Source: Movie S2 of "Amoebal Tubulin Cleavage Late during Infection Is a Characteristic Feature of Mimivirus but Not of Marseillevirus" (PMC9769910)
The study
The authors infect A. castellanii trophozoites with one of two giant DNA viruses, Mimivirus or Marseillevirus, and compare the host cell's shape, actin and microtubules over the infection, using fixed-cell confocal imaging, Western blots and live imaging.

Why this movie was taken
It is the Marseillevirus part of the live-imaging comparison. Cells were infected at MOI 10 with virus particles stained with SYBR Green I (a DNA dye). The frames are greyscale, single-panel differential interference contrast (DIC) images, with no fluorescence colour visible. For following the initial steps of infection, the methods describe PYG medium with 1% low-melting agarose, used to reduce amoeba motility. The supplement says recording lasted 24 h; the main text gives Marseillevirus imaging overall as 2 to 44 h postinfection, so the exact start is unsure. The file has 97 frames; frame interval and scale are not given, and no clock or scale bar is visible in the frames supplied. Some of the paper's movies were stitched from tiles, which can leave a vertical line.

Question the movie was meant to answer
What, if anything, happens to the shape, size and movement of amoebae over time after Marseillevirus infection?

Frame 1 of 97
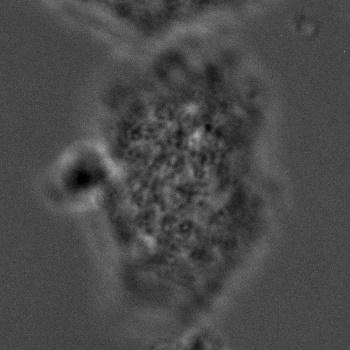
The cell filling the field is an *Acanthamoeba castellanii* trophozoite, the feeding, crawling form of the amoeba. In healthy trophozoites, actin assembly at the edge pushes out flat pseudopods and spiky acanthopodia, and myosin contraction pulls the rear along. Microtubules help organise organelles, and a contractile vacuole expels water. Actin also drives the engulfment of food, a route giant viruses can exploit: Marseillevirus is known to enter in endocytic or phagocytic vesicles, then build a cytoplasmic viral factory. The movie asks whether infection alters the shape, size and movement that this cytoskeleton supports.

For now the amoeba is still spread and elongated rather than rounded, so it is probably adherent with a working cortex. Its interior is packed with granules and small ring-like vesicles, probably mitochondria, lipid droplets and endocytic compartments, surrounded by a smoother, paler margin that may be thin, organelle-poor cytoplasm, although out-of-focus haze contributes. I cannot identify a nucleus, contractile vacuole or viral factory with confidence. Parts of other cells lie close to both ends, and a compact round body touches one flank; it could be a small rounded cell, a bleb or material being engulfed. Single virions are too small to resolve in DIC, so infection is known only from the protocol, and motility cannot be judged from one frame.

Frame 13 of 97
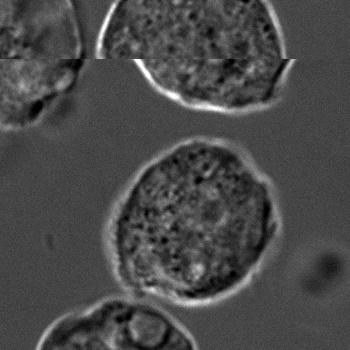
The trophozoite switches from a spread, deformable shape to a compact one, and most of the change falls within a single frame step. It first flattens along a larger neighbour and bends into a crescent with a drawn-out end; by frame 9 it is nearly circular and by frame 11 it lies free. The neighbour's edge has already become sharp and smoothly curved by frame 6, so the cells do not round together. The framing shifts after frames 2 and 5, but the crescent carries across the second shift and a fixed body stays put during rounding, so this is probably one cell. Rounding probably reflects weaker adhesion and less actin-driven protrusion while myosin tension pulls the cortex in. Its smaller footprint need not mean lost volume, since a rounded cell is thicker.

The margin stays uneven afterwards, so the cortex is still active. Rounding of several cells fits infection, but agarose, light stress or early encystment could do the same; no cyst wall is evident. A dark centre with a paler surround, clearest at frame 12, is probably the nucleus and its large nucleolus, though DIC cannot exclude a viral factory. The large neighbour's vacuole changes size over frames 3 to 6 and another lies in the lower neighbour; both are probably contractile. The round body seen at the start soon lies apart, arguing against engulfment. The upper cell's sharp break is a stitching seam.

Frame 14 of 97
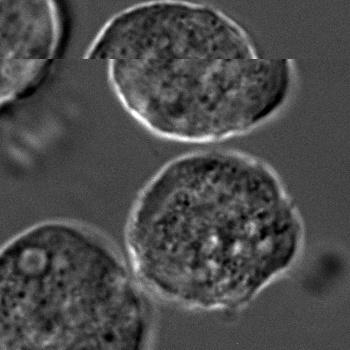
The amoebae stay rounded but keep moving. The central cell shifts by a small fraction of its diameter, while the upper cell comes down close to it and the lower neighbour, which already touched it from beneath, slides round to its flank. A fixed body beside them does not move and the cells go in different directions, which excludes stage drift, though passive jostling of weakly attached cells could contribute. Rounding has therefore not stopped displacement.

The central cell's cortex is still being remodelled: its margin gains a shallow indentation on one side, and a smooth, granule-poor band lies beneath the opposite edge. That band is probably actin-rich ectoplasm, from which organelles are excluded. Several refractile bodies now stand out inside, perhaps vesicles or lipid droplets carried in by cytoplasmic flow, or brought into focus. The probable nucleus is no longer clear, perhaps because it has left the focal plane.

The lower neighbour, if the same cell, now shows a smaller ring-like body where a large vacuole was; partial emptying of a contractile vacuole is possible. Nothing here is specific to infection.

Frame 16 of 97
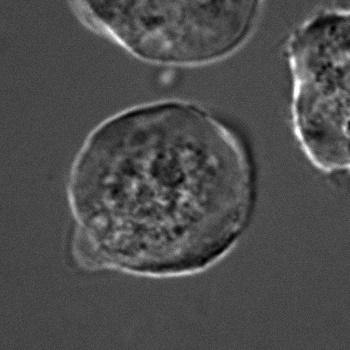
The amoeba remains rounded, but its cortex is still making protrusions. Partway through the interval its upper margin grows short, irregular projections and the opposite side indents more deeply, probably through local actin assembly and myosin contraction. The lower neighbour has by then separated from it, so a contact that lasted about three frames ends without fusion.

The central cell now has a smoother outline, with one clear, granule-free bulge. The cell edge continues across the bulge's base, which suggests a bleb: membrane lifted off the cortex by internal pressure. A small hyaline pseudopod would look similar. Granules gather centrally inside a broad clear rim, consistent with ectoplasm and endoplasm separating. This may be a different cell, because neighbours and the seam changed together in the last step, so I would not read that jump as migration.

The newly visible cell at the side has a spiky, uneven edge, so rounding is not uniform. The lower neighbour's ring-like body kept its size while visible, giving no further support for vacuole emptying.

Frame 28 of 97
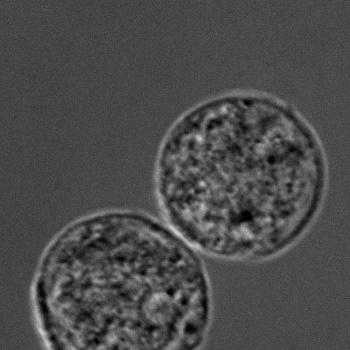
The amoebae settle into a nearly spherical form, as expected when cortical tension is no longer opposed by protrusion and spreading adhesion. No cell now carries a bleb-like bulge. One flank has a few fine projections at first, and later outlines are mostly smooth with slight bulges. Granules reach almost to the cortex in most cells, so the broad clear ectoplasm has narrowed, perhaps because cytoplasm is no longer being polarised for crawling.

Diameters vary without a steady trend. A large, smooth vacuole, probably contractile, widens between frames 17 and 18 and is absent in the next frame; filling and emptying is plausible, but neighbours change so much that I cannot be sure the same cell is being followed. The view is also reframed at frames 17, 24 and 25, so changes across those steps are not migration. Between them cells still shift, though loosened cells could be drifting rather than crawling.

Two rounded cells come together by frame 26, and a pair remains in short contact to the end of the interval. Each is about as large as the earlier single cells and no furrow was seen, so division is unlikely. The pale rims may be defocus and do not establish a cyst wall. Persistent rounding fits infection but does not prove it.

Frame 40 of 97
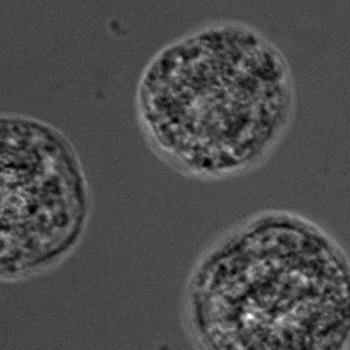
The two touching amoebae stay separate cells. They keep their contact for most of the interval while the lower one swings around its partner, from one flank to the other, then detaches with a gap between them. Neither fuses nor divides, which supports reading the contact as transient adhesion. In the later part, the upper cell barely shifts while the lower one travels over half a diameter and a third cell moves in from the side, so stage drift cannot explain it. Whether they crawl or roll while weakly attached is unclear, as no leading pseudopod appears.

The cortex still deforms: the lower cell raises a shallow bulge and later a blunt corner, while the upper one loses its near-perfect circle and appears slightly smaller, though defocus may contribute. Actomyosin is probably still generating local tension without organising spreading.

The lower cell's pale vacuole gives way to a small bright crescent. Partial emptying is possible, but so is rotation out of focus. No viral factory or lysis is evident.

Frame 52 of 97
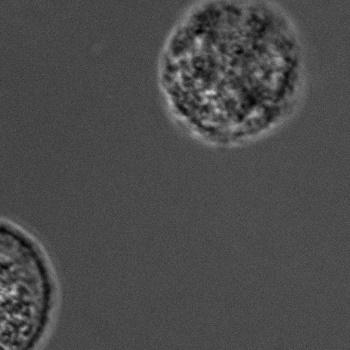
The amoebae differ in motility despite sharing a rounded form. The neighbour at the central cell's flank travels more than a diameter, touches it briefly, then moves on past its upper side. The central cell barely shifts until a small late move. Its granules also hold nearly the same arrangement through the middle of the interval, which argues against rolling then and suggests little cytoplasmic streaming. In the late move that pattern turns as a whole by about a quarter of a right angle, so the cell is loosely enough held to roll.

As the neighbour leaves, it draws out a blunt corner and then a pointed rear. This tilts the earlier crawling-or-rolling question toward crawling, with myosin retracting a still-attached rear, although a passing adhesive tether is possible. The lower cell also departs, and another enters from the opposite side.

Infection may have advanced unevenly between cells, but DIC cannot show their viral stage. The central cell looks slightly smaller, a difference that focus could explain. No cell visibly divides, fuses or lyses.

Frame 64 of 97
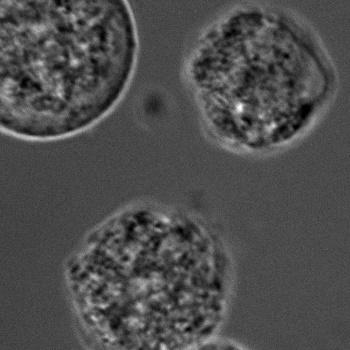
The rounded amoebae now split into a stationary cell and more mobile neighbours, with the cortex still active in both. The upper cell stays near its place and is almost circular until frame 57, then within one step shows a blunt corner on one flank over a smooth, granule-free crescent. Corner, crescent, a nearby dark body and a bright granule then hold nearly the same arrangement to the end, so this cell is neither rolling nor streaming strongly. Blebs in other cells usually retract within a minute or so. If 24 h is spread over these 97 frames, persistence favours a stalled hyaline protrusion or a vacuole against the cortex.

The lower neighbour travels in with a broad granule-free crescent of its own. Between frames 54 and 57 that crescent passes from the upper flank to the lower edge, about a right angle, so either the cell rolls with its granule mass off-centre or the granules withdraw from successive parts of the cortex. A cell there, perhaps a different one, then touches a partner and develops flat sides and corners that move around its outline. Local actomyosin tension or adhesion to that partner could produce these. None of the cells respreads. The small bodies drifting between cells could be debris, but no lysis is seen, so they are not evidence of viral release.

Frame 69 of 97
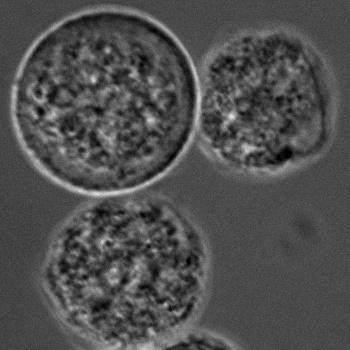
The amoebae are displaced while staying rounded, and at least some of this movement looks passive. A large neighbour moves inward and presses against the previously stationary cell. It wobbles, then drops by about a quarter of its diameter and nearly meets the lower cell. Its outline stays almost circular with no leading pseudopod or drawn-out rear, and its main granule pattern travels with it until the last step, which fits drifting or being nudged better than crawling.

The cell it touches also shifts and turns. Its dark body, bright granule and smooth crescent rotate together by roughly a third of a right angle, so the earlier view that this cell does not roll no longer holds. The crescent survives the turn, so it is probably a stable structure at the cortex. The flank above it flattens, suggesting continuing local deformation.

The large cell is clearly broader than its neighbours. Swelling from failing water balance is possible, but natural size variation or focus could explain it. No cyst wall, fusion or lysis is evident.

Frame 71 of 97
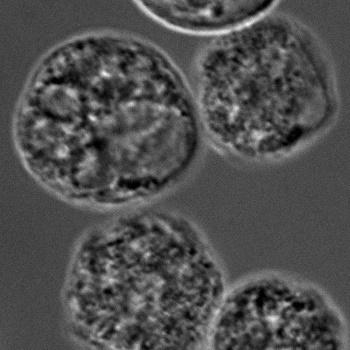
The rounded amoebae keep being displaced, and one with a strikingly reorganised interior now lies among them. The large cell first shifts away from the lower cell while overlapping its side neighbour's edge. Then a bright-rimmed cell, probably the same one, is almost out of view above, and a different amoeba apparently occupies its place. The overlap suggests that cell sat at another height, so the earlier "pressing" may be partly superposition.

In the newcomer, a broad, finely textured, organelle-poor territory about half the cell's diameter across fills much of one side, with granules crowded around it and smaller smooth bodies elsewhere. In a related marseillevirus, factories can occupy almost the whole cell, alongside virion-filled vesicles [PMC11936420], so this is the best factory candidate so far and the smooth bodies could be such vesicles. A swollen or merging vacuole or enlarged nucleus could look similar, and without a DNA or capsid signal DIC cannot decide.

The side neighbour keeps its smooth crescent and dark body while its flank sharpens into a corner, so its cortex still deforms. The lower cell moves with a partner against its flank. No cell visibly lyses.

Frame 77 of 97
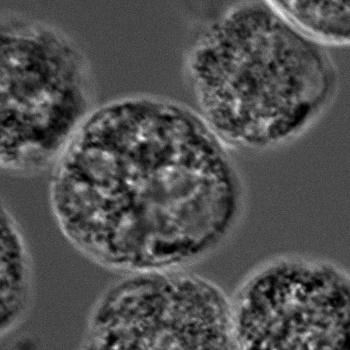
The amoeba with the reorganised interior is carried nearly half its diameter toward the lower pair, probably more by passive displacement than by crawling. About half of that travel comes in the last step, as a newcomer closes on its upper flank and the side neighbour is displaced away. The large cell shows no leading pseudopod or drawn-out rear, and the flank facing the side neighbour is flattened, consistent with crowding. Overlap at different heights remains possible.

Its organelle-poor territory, smooth round body and dark bar keep almost the same arrangement, apart from a brief blurring that reverses and is probably focus or tilt. Little streaming or rolling is therefore evident. This persistence makes a cycling contractile vacuole less likely and fits a stable viral factory, though the territory does not clearly grow and a static vacuole or enlarged nucleus remains possible.

The side neighbour keeps its crescent and dark body, but its corner rounds off late, so its cortex remains deformable. No cell respreads or lyses.

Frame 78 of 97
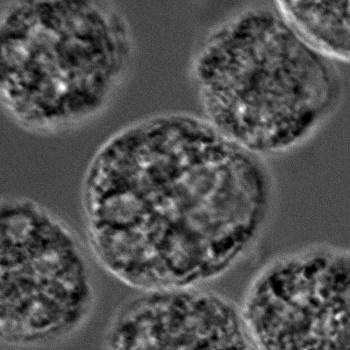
The large amoeba now rolls as a unit while being displaced by about a fifth of its diameter. Its organelle-poor territory, smooth round body and dark bar all turn the same way by about a third of a right angle, keeping their spacing, so whole-cell rotation explains the change better than cytoplasmic streaming. The sense of the turn fits rolling along the side neighbour, which barely moves, though shear from crowding could also drive it. The little rolling noted earlier therefore reflects that interval, not firm anchorage.

The upper newcomer separates from it, while another cell moves in below. Their unequal, divergent shifts exclude stage drift alone. The large cell forms no leading pseudopod, and its outline evens out as this contact ends, suggesting a compliant cortex relaxing under tension.

The territory's survival through the turn supports a stable internal structure. A viral factory remains plausible, but the territory does not clearly enlarge and its identity is unproven.

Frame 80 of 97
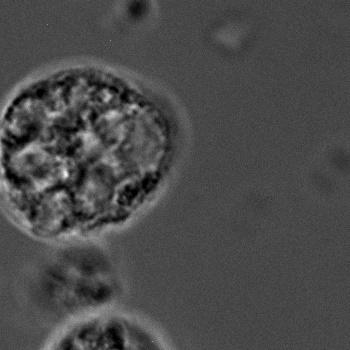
The large amoeba loses nearly all its neighbours across a break in the recording, while keeping its own internal layout. It first shifts by about a third of its diameter, in contact with the side neighbour. In the next step fixed camera specks appear that were absent before, so the framing, and possibly the recording time, has jumped. The loss of the neighbours therefore cannot be timed or read as crawling. Cells that had been touching are gone while this one remains, so they probably separated from it unseen, as weakly attached cells would under fluid flow or jostling. No ghosts or spilled granules suggest mass lysis.

The cell left behind is most likely the same one, because the organelle-poor territory, round body and dark bar keep their relative places and have barely turned. The round body looks broader and other smooth compartments stand out more, so vacuoles may be swelling, though focus has probably changed. The territory does not enlarge, so this gives no new support for factory growth. A blurred granular body below lies at another height and could be a cell or a remnant. No cell respreads.

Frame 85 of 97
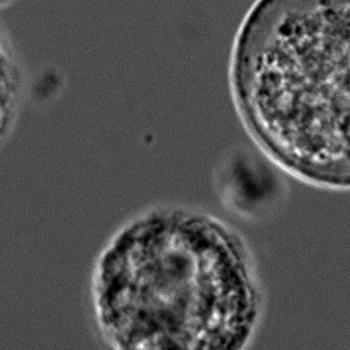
The large amoeba is displaced quickly, then rocks and settles toward the lower cell. It first moves about half its diameter while the blurred body hardly shifts, which excludes stage drift. It then creeps downward; its contents turn together by about a third of a right angle and partly back, and a pointed corner appears once and is nearly gone by the next frame, suggesting brief cortical tension or a tether. With no sustained pseudopod, passive movement remains likely.

Its organelle-poor territory and dark bar persist to frame 84. The territory then looks broader and smoother, its round body fades, and compartments opposite sharpen. Factory growth or vacuole swelling could do this, but so could a focal shift.

The whole view then changes in one step, including the stationary blurred body and the fixed camera specks, so the field has been reframed and the step says nothing about movement or lysis. The cells now present are probably different: one has a granule-free rim, perhaps ectoplasm, but no clear double cyst wall; the lower has a dark centre in a pale surround, possibly a nucleus. Both remain rounded, and no lysis was captured.

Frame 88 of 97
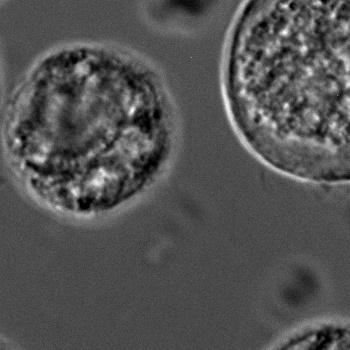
The two rounded amoebae behave differently: the lower one is carried past its larger neighbour, while the larger cell barely moves but redistributes its contents. The travelling cell covers about a third, then a quarter, then nearly half of its diameter, with no leading pseudopod or drawn-out rear. Its dark centre and bright bounding arc keep their arrangement through the first two moves, so drifting fits better than crawling. In the last move a broad, finely textured territory bordered by a dark curve replaces that pattern, probably because the cell rolled or tilted. The territory could be a viral factory, but a nucleus or vacuole remains possible.

In the larger cell, the granule-free rim narrows on the outer flank while a broad clear crescent opens along the lower edge over the last two steps. Endoplasm may be withdrawing from the cortex there, producing a hyaline cap, or an off-centre granule mass may be turning with the cell. The shifting rim argues against a fixed cyst wall. Neither cell respreads or lyses.

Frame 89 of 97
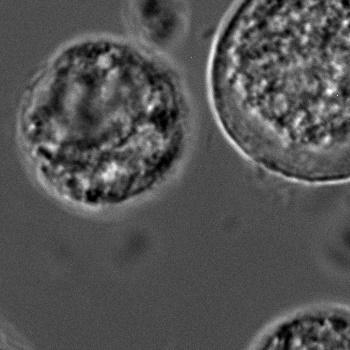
The smaller amoeba is carried a short way toward its larger neighbour as the larger cell shifts to meet it, roughly halving the gap. The lower cell and the defocused one above move in other directions, so this is not stage drift. The smaller cell travels only about a tenth of its diameter, with no leading pseudopod or drawn-out rear, so passive displacement still fits best.

Its finely textured territory, the dark curve, a pale round body and a short dark bar keep their positions without turning. The territory is therefore not a fleeting focus effect, and streaming around it is weak. A stable viral factory remains possible, but it does not enlarge, and a nucleus or vacuole is not excluded.

In the larger cell, the clear crescent now reaches further up the flank facing its neighbour and is somewhat broader there. Either the hyaline cap is spreading as endoplasm withdraws from the cortex, or the off-centre granule mass is turning with the cell. Both cells stay rounded and intact.

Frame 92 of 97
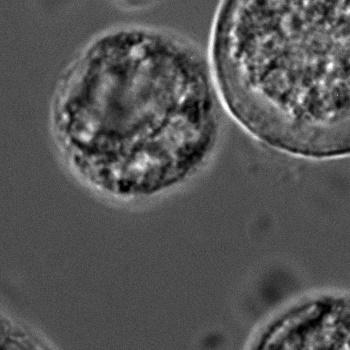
The smaller amoeba rocks away from its larger neighbour and back, ending with their edges almost touching. It first moves off by about a seventh of its diameter, roughly doubling the gap, while its contents turn together by about a quarter of a right angle. It then returns and nearly regains its old orientation. This reversible, whole-cell motion without a pseudopod or retracting rear suggests a loosely held cell pushed by fluid or neighbours, though a tether could also pull it back. In the last step the larger and lower cells shift upward almost equally, so part of that movement may be stage drift or bulk flow.

Its finely textured territory and dark curve survive the turn without enlarging, compatible with a stable viral factory but also a nucleus or vacuole. The larger cell's clear crescent keeps its width and place, with a ring-like body beside it, so neither endoplasm withdrawal nor turning of the granule mass appears to be continuing. Neither cell flattens, respreads or lyses.

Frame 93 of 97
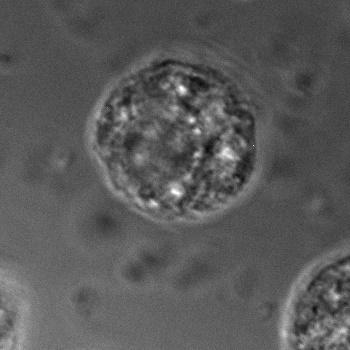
The smaller amoeba persists across a break in the recording, now turned as a whole by about two thirds of a right angle. Allowing for that turn, its finely textured territory and the surrounding bright granules match the cell that had been touching the large neighbour, so it is most likely the same cell, still rounded and intact. Fixed camera specks change in this step, so neither its travel nor the time elapsed can be judged.

The large cell with the clear crescent is no longer beside it. No ghost or spilled granules lie in its place, so it probably separated and left the view, but lysis during the unrecorded gap cannot be excluded. The medium now holds many small defocused bodies, which could be fragments of lysed amoebae, shed vesicles or other debris. They are far too large to be single virions; a related marseillevirus leaves virions in extracellular vesicles near burst cells [PMC11936420], but nothing here shows what these bodies contain.

The territory's survival through the turn supports a stable internal structure, whether viral factory, nucleus or vacuole. One flank is flattened without a neighbour against it, so the cortex may be under uneven tension; no pseudopod or double cyst wall is evident.

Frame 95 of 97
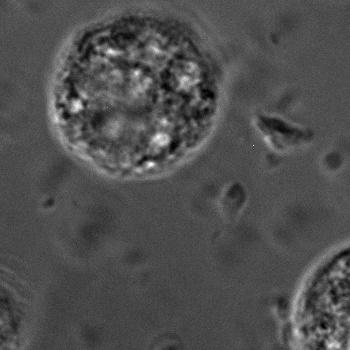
The amoeba drifts and then rolls as a whole, still without organised crawling. It first moves sideways by about a quarter of its diameter with its contents almost unturned, then upward by about a fifth. During that second move the bright granules, the dark spot and its pale companion all turn the same way by just over a quarter of a right angle, so the cell body rotates rather than streams. Its neighbours shift little, excluding simple stage drift, and it forms no leading pseudopod.

The cortex still deforms: a small corner appears on the lower flank midway and is gone by the end, when the outline is rounder. The textured territory survives but looks partly divided by a dark band, which tilt or focus could cause, so it adds nothing firm for a viral factory.

Among the suspended bodies, an angular one comes into focus, perhaps folded membrane from a lysed amoeba, and ragged material lies against the lower neighbour's flank, either stuck debris or blebs. Both cells remain intact, and no lysis is captured.

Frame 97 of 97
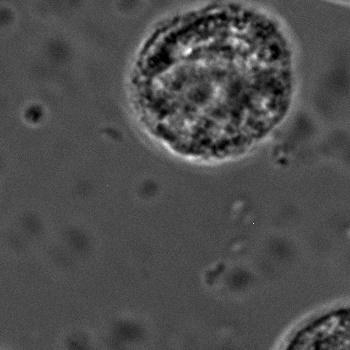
The amoeba ends the movie rounded and intact, turning as a whole rather than crawling. The first step is probably another field jump, since fixed camera specks shift along with cells and suspended bodies, so identity with the previous cell is uncertain. In the last step the bright boundary of its textured territory and a streak beside it turn together by about a third of a right angle. Displacement is under a tenth of a diameter, and the lower neighbour shifts similarly, so drift could explain it.

The territory, with a dark spot inside, could be a nucleus with its nucleolus or a viral factory. A faint double contour on one flank turns with the cell, perhaps folded cortex or early encystment, but it does not encircle the cell.

Overall, spread trophozoites give way to rounded, poorly adherent ones with no captured lysis or respreading. Infection may weaken actin-based adhesion and protrusion, but field jumps and no uninfected comparison leave cause and size trends unresolved.

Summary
*Acanthamoeba* trophozoites feed and crawl by balancing actin-driven protrusion and adhesion against myosin tension in the cortex. Marseillevirus is known to enter in endocytic or phagocytic vesicles and build a cytoplasmic factory. The movie shows that balance shifting toward rounding. A spread, elongated amoeba fills frame 1; the followed cell stays crescent-shaped to frame 8 and is round by frame 9. The cortex stays active through frame 16, with short projections and a probable bleb, then outlines become nearly circular by frame 28.

From frames 28 to 69 the rounded cells touch, separate and shift. One neighbour draws out a pointed rear around frame 50, suggesting crawling, but later movement is mostly drifting and whole-cell rolling. From about frame 71, some cells contain a broad, organelle-poor territory that could be a viral factory, nucleus or vacuole. Debris-like bodies are abundant from frame 93, yet no lysis or respreading is captured. None of these cells reaches the coarse, vesicle-filled, ragged state of the lysing cell in the authors' later Marseillevirus movie (24 to 44 h). Frame interval is not given; if 24 h spans the file evenly, frames are about 15 minutes apart, putting rounding near 2 h of recording, not necessarily postinfection.

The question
Partly. The amoebae change from spread (frames 1 to 8) to rounded (from frame 9) and stay rounded to frame 97, with local deformation but no respreading. They keep being displaced, but directed crawling becomes hard to find: frames 47 to 51 give the best evidence for it, while frames 69, 78, 89 and 95 favour passive drift or rolling. Size is suggestive only. The view is unbroken from frame 25 to 79, and the upper cell, if one cell throughout, narrows by a tenth to a fifth between frames 28 and 58. Focus contributes, and much larger rounded cells appear later. In other work, cells infected with the marseillevirus relative kyotovirus become smaller, rounder and less motile than uninfected controls [PMC8552732], which fits. Here the cause stays unresolved: there is no uninfected comparison or infection signal, and agarose can restrict movement. Fixed camera marks show reframing at frames 3, 6, 16, 17, 24, 25, 80, 85, 93 and 96, so movement across those steps cannot be read, although the large cell (79 to 80) and the smaller cell (92 to 93) are recognisable on both sides.

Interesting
1. A large amoeba keeps an organelle-poor territory about half its diameter across in frames 71 to 84, even while rolling (frame 78). This could be a viral factory; in a related marseillevirus, factories can fill almost the whole cell [PMC11936420]. Confidence is low to moderate, because an enlarged nucleus or static vacuole could look similar. DNA and capsid labelling with a nuclear-envelope marker in the same cells would decide.

2. Rounded cells turn with their contents fixed in place (frames 78, 90 and 95, and across the break at 93). They may have lost firm adhesion while their cytoplasm streams little. I am fairly confident of the rotation, less so of the cause. Controlled-flow detachment assays, substrate-contact imaging and organelle tracking in infected and mock-infected cells would test it.

3. Three cells show a smooth, granule-free crescent: one where it shifts around the cell (frames 54 to 57), one where it keeps its place at the cortex through a turn (frames 58 to 79), and one where it opens along an edge (frames 86 to 92). These could be hyaline caps where endoplasm has separated from the cortex, or vacuoles. Confidence is low. Live F-actin, membrane and vacuole markers with z-stacks would separate them, and a cellulose stain would check for encystment.

